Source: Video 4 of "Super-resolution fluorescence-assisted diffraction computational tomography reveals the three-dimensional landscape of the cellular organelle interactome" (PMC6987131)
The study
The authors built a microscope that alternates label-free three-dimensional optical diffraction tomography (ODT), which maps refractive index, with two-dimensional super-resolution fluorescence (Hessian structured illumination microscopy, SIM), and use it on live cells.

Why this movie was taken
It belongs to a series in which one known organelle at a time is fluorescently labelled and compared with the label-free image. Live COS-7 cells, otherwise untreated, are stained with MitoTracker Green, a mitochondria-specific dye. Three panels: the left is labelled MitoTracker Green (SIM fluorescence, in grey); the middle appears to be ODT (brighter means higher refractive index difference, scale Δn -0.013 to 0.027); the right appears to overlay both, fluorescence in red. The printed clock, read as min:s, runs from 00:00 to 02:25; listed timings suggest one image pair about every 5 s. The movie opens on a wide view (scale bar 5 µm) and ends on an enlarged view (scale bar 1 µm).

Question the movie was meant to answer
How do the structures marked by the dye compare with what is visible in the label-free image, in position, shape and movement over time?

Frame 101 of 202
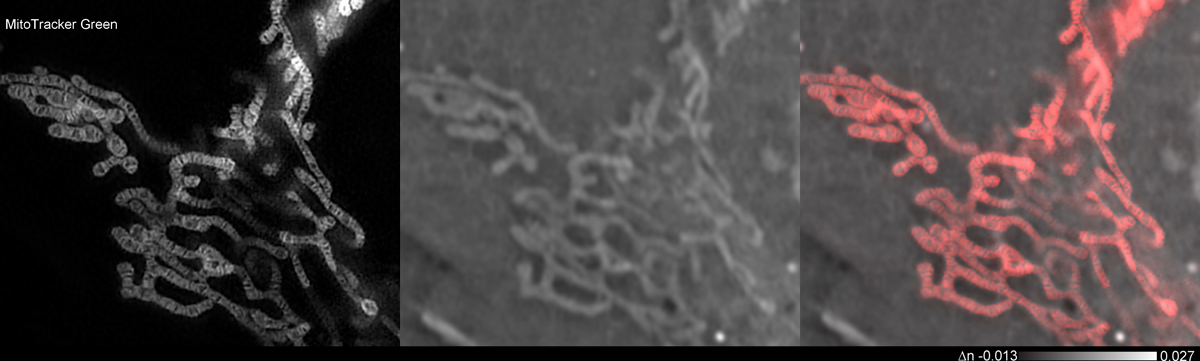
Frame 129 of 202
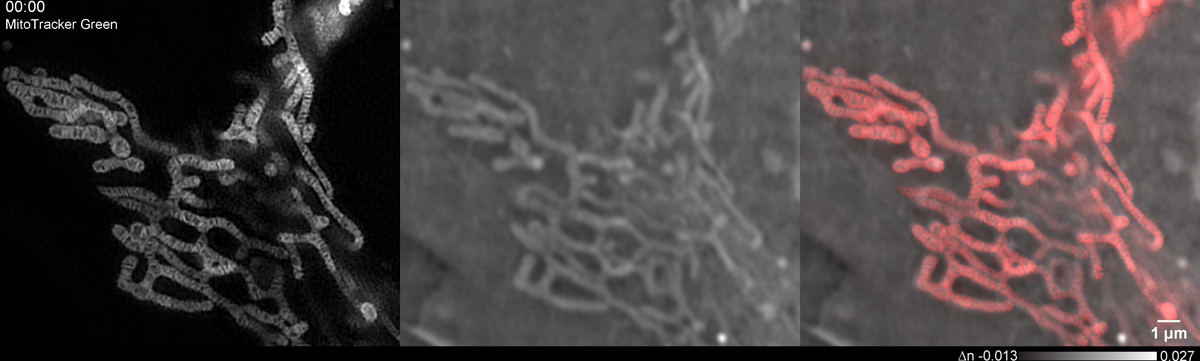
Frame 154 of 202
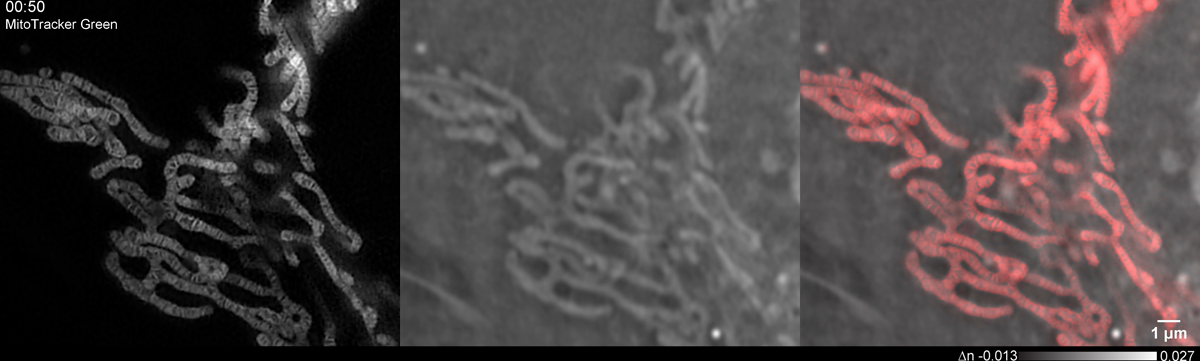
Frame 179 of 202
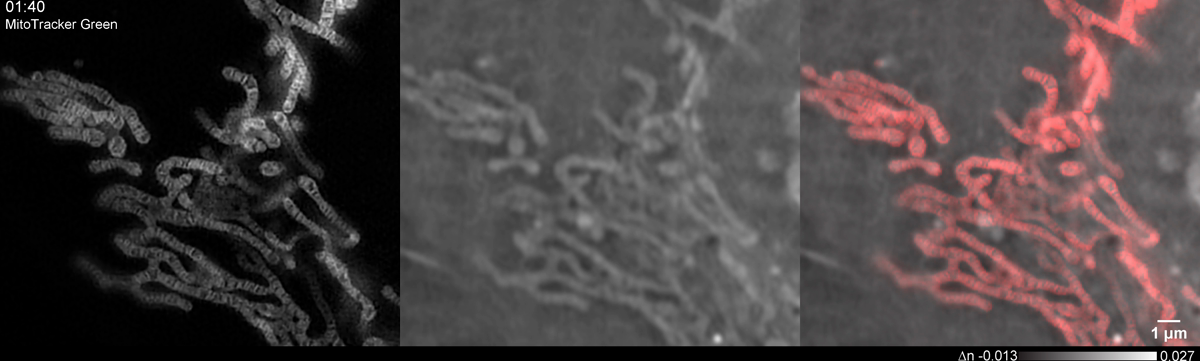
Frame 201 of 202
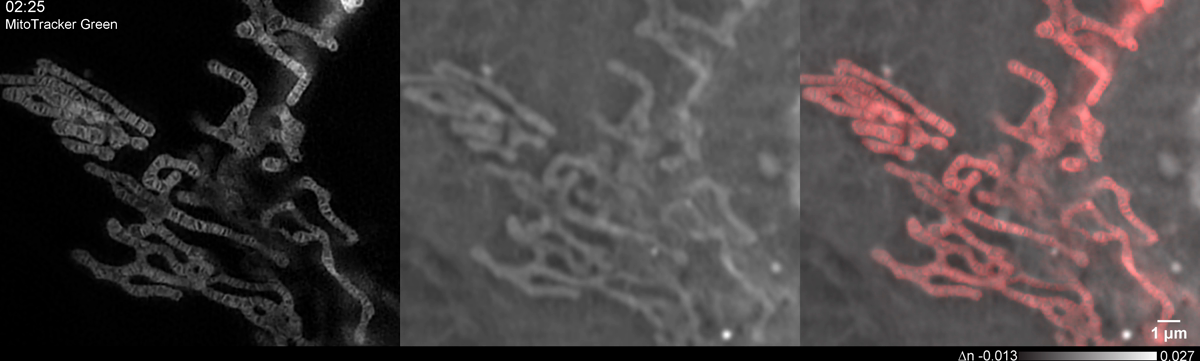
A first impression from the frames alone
The mesh changes from closed loops into roughly parallel, free-ended tubules. Seen: at 00:00 the flank mitochondria form a mesh with several closed openings. From about 01:05-01:25 much of it reads as long, roughly parallel tubules running from the nuclear side to the cell edge, with free tips facing outward, and this persists to 02:25. The notes follow single breaks and tips but not this change in the whole region. Inference: it could be collective alignment along microtubules, a change in cytoplasmic tension, net loss of junctions, or early light stress. The last is plausible because the dye signal also falls over the recording.

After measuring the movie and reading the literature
Mitochondrial mesh openings narrow, but loops remain
In one patch of one cell, the openings of a mitochondrial mesh narrowed within about a minute and a few ends came loose, but loops were not lost overall; whether this exceeds ordinary mitochondrial movement cannot be told from one patch.

This is one patch of one cell. The claim that its mesh turned from closed loops into free-ended tubules fails as stated: loop counts do not fall and ends do not consistently rise (6.0 to 7.5 holes, 22.7 to 25.3 ends; in a tighter region ends drop from 13 to 9.8), although the counter detects artificial cuts. Loops remain at the end. By eye there are a merger of two openings, one loop end coming free and one hook uncurling outward; the long upper tubule's tip points inward.

What is seen is narrowing. In fluorescence, openings narrow in 9 of 9 settings. The label-free map narrows too, but less (18 to 14.5 px, p 0.03). Enclosed area largely recovers. Sharpness dips and tubules look wider mid-movie, so blur adds to the effect. Orientation becomes modestly more uniform in both channels, along an axis already present at the start. The wide view does not clearly reproduce this rise.

Flow tracking, which recovers a synthetic stretch exactly, gives about 8% lengthening and 8-10% compression in both channels. Compression of similar size occurs in both neighbouring regions, so only the lengthening is particular to the mesh.

Is this more than usual? The tightened control weakens my first answer. In label-free Video 10, three patches filled with mitochondria give 36 windows of 145 s. Eight match the fluorescence change in size, but only three match the label-free change, one of them upward. The mesh is therefore at the edge of that range. The patches were chosen by eye, are sparser, and come from one other movie. I favour ordinary remodelling with a focus contribution at about 65%.

The cause is untested. There is no microtubule, actin or tension label, no light-dose series and no unilluminated twin. Light stress is weakly supported: dye loss of 20% is explained by bleaching and no progressive swelling is seen, but compression in all three regions prevents me from calling everything local. Out-of-plane loops cannot be excluded, since one plane is displayed; the paper's Fig. S10 puts about 0.3 of mitochondrial area in a 0.86 µm slab.

The paper uses the movie for colocalisation; Figs 3b, 4 and S10 do not report this change. The nearest opened work shows that mitochondrial orientation follows microtubules and shapes fluctuate under cytoskeletal forces on the same scale. What is left as new is one corrected description: narrowed openings without net loop loss.

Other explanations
1. A mildly unusual alignment event, driven by microtubules or tension (about 12%). For: ODT alignment at the edge of the control (1 of 36 upward) and an 8% stretch seen only in the mesh. Against: axis present from the start, one patch. Untested: no cytoskeletal label.
2. Focus or axial change as the main cause (about 10%). For: sharpness and width changes, blurred tip, weaker narrowing in ODT. Against: ODT coherence and strain agree with SIM, and coherence stays high after focus recovers. Out-of-plane loops cannot be excluded, as only one ODT plane is shown.
3. Early light stress (about 8%). For: 20% dye loss, which bleaching alone explains; about 0.9 compression in all three regions could fit a cell-wide response; the paper reports SIM phototoxicity in dividing cells. Against: no progressive swelling, and coherence does not rise in the other regions. Not run: light-dose series or an unilluminated twin; no such data available.
4. Net junction loss or fission (about 5%). For: one loop freed an end. Against: counts.

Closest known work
PMC10008531 (opened), nearest: in Xenopus melanocytes mitochondrial orientation follows microtubules in 10 x 10 µm patches and cytoskeletal forces change mitochondrial shape over seconds to minutes. Same scale and kind; different cell, individual organelles rather than a connected mesh, with cytoskeletal label and drugs.
PMC3486901 (opened): constantly reshaping reticulum modelled by tip-to-tip and tip-to-side fusion/fission; no narrowing of openings.
PMC10691360 (opened): SIM with MitoTracker Green; photosensitised cells shorten and swell after 60-80 s, controls unchanged at 60 s; no photosensitiser here.
PMC7603527 (opened): Hessian SIM, same dye, HeLa and COS-7; about cristae.
PMC5056443, PMC7478960 (abstracts only): actin cycling; KIF5B tubulation.
Left as new: only the single-patch description that openings narrow without net loop loss.

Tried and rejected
Loop, end and junction counts at several settings: no net loss. ODT hole counts: too noisy. Fixed-line tubule spacing: uninformative. Wide-view coherence: did not support the rise, patch placed by eye at low resolution. First Video 10 comparison had a wrong scale; the second kept badly filled patches; replaced by 3 filled patches, 36 windows. A check returned no output; its Video 10 strain comparison was not rerun, so strain has no label-free control.

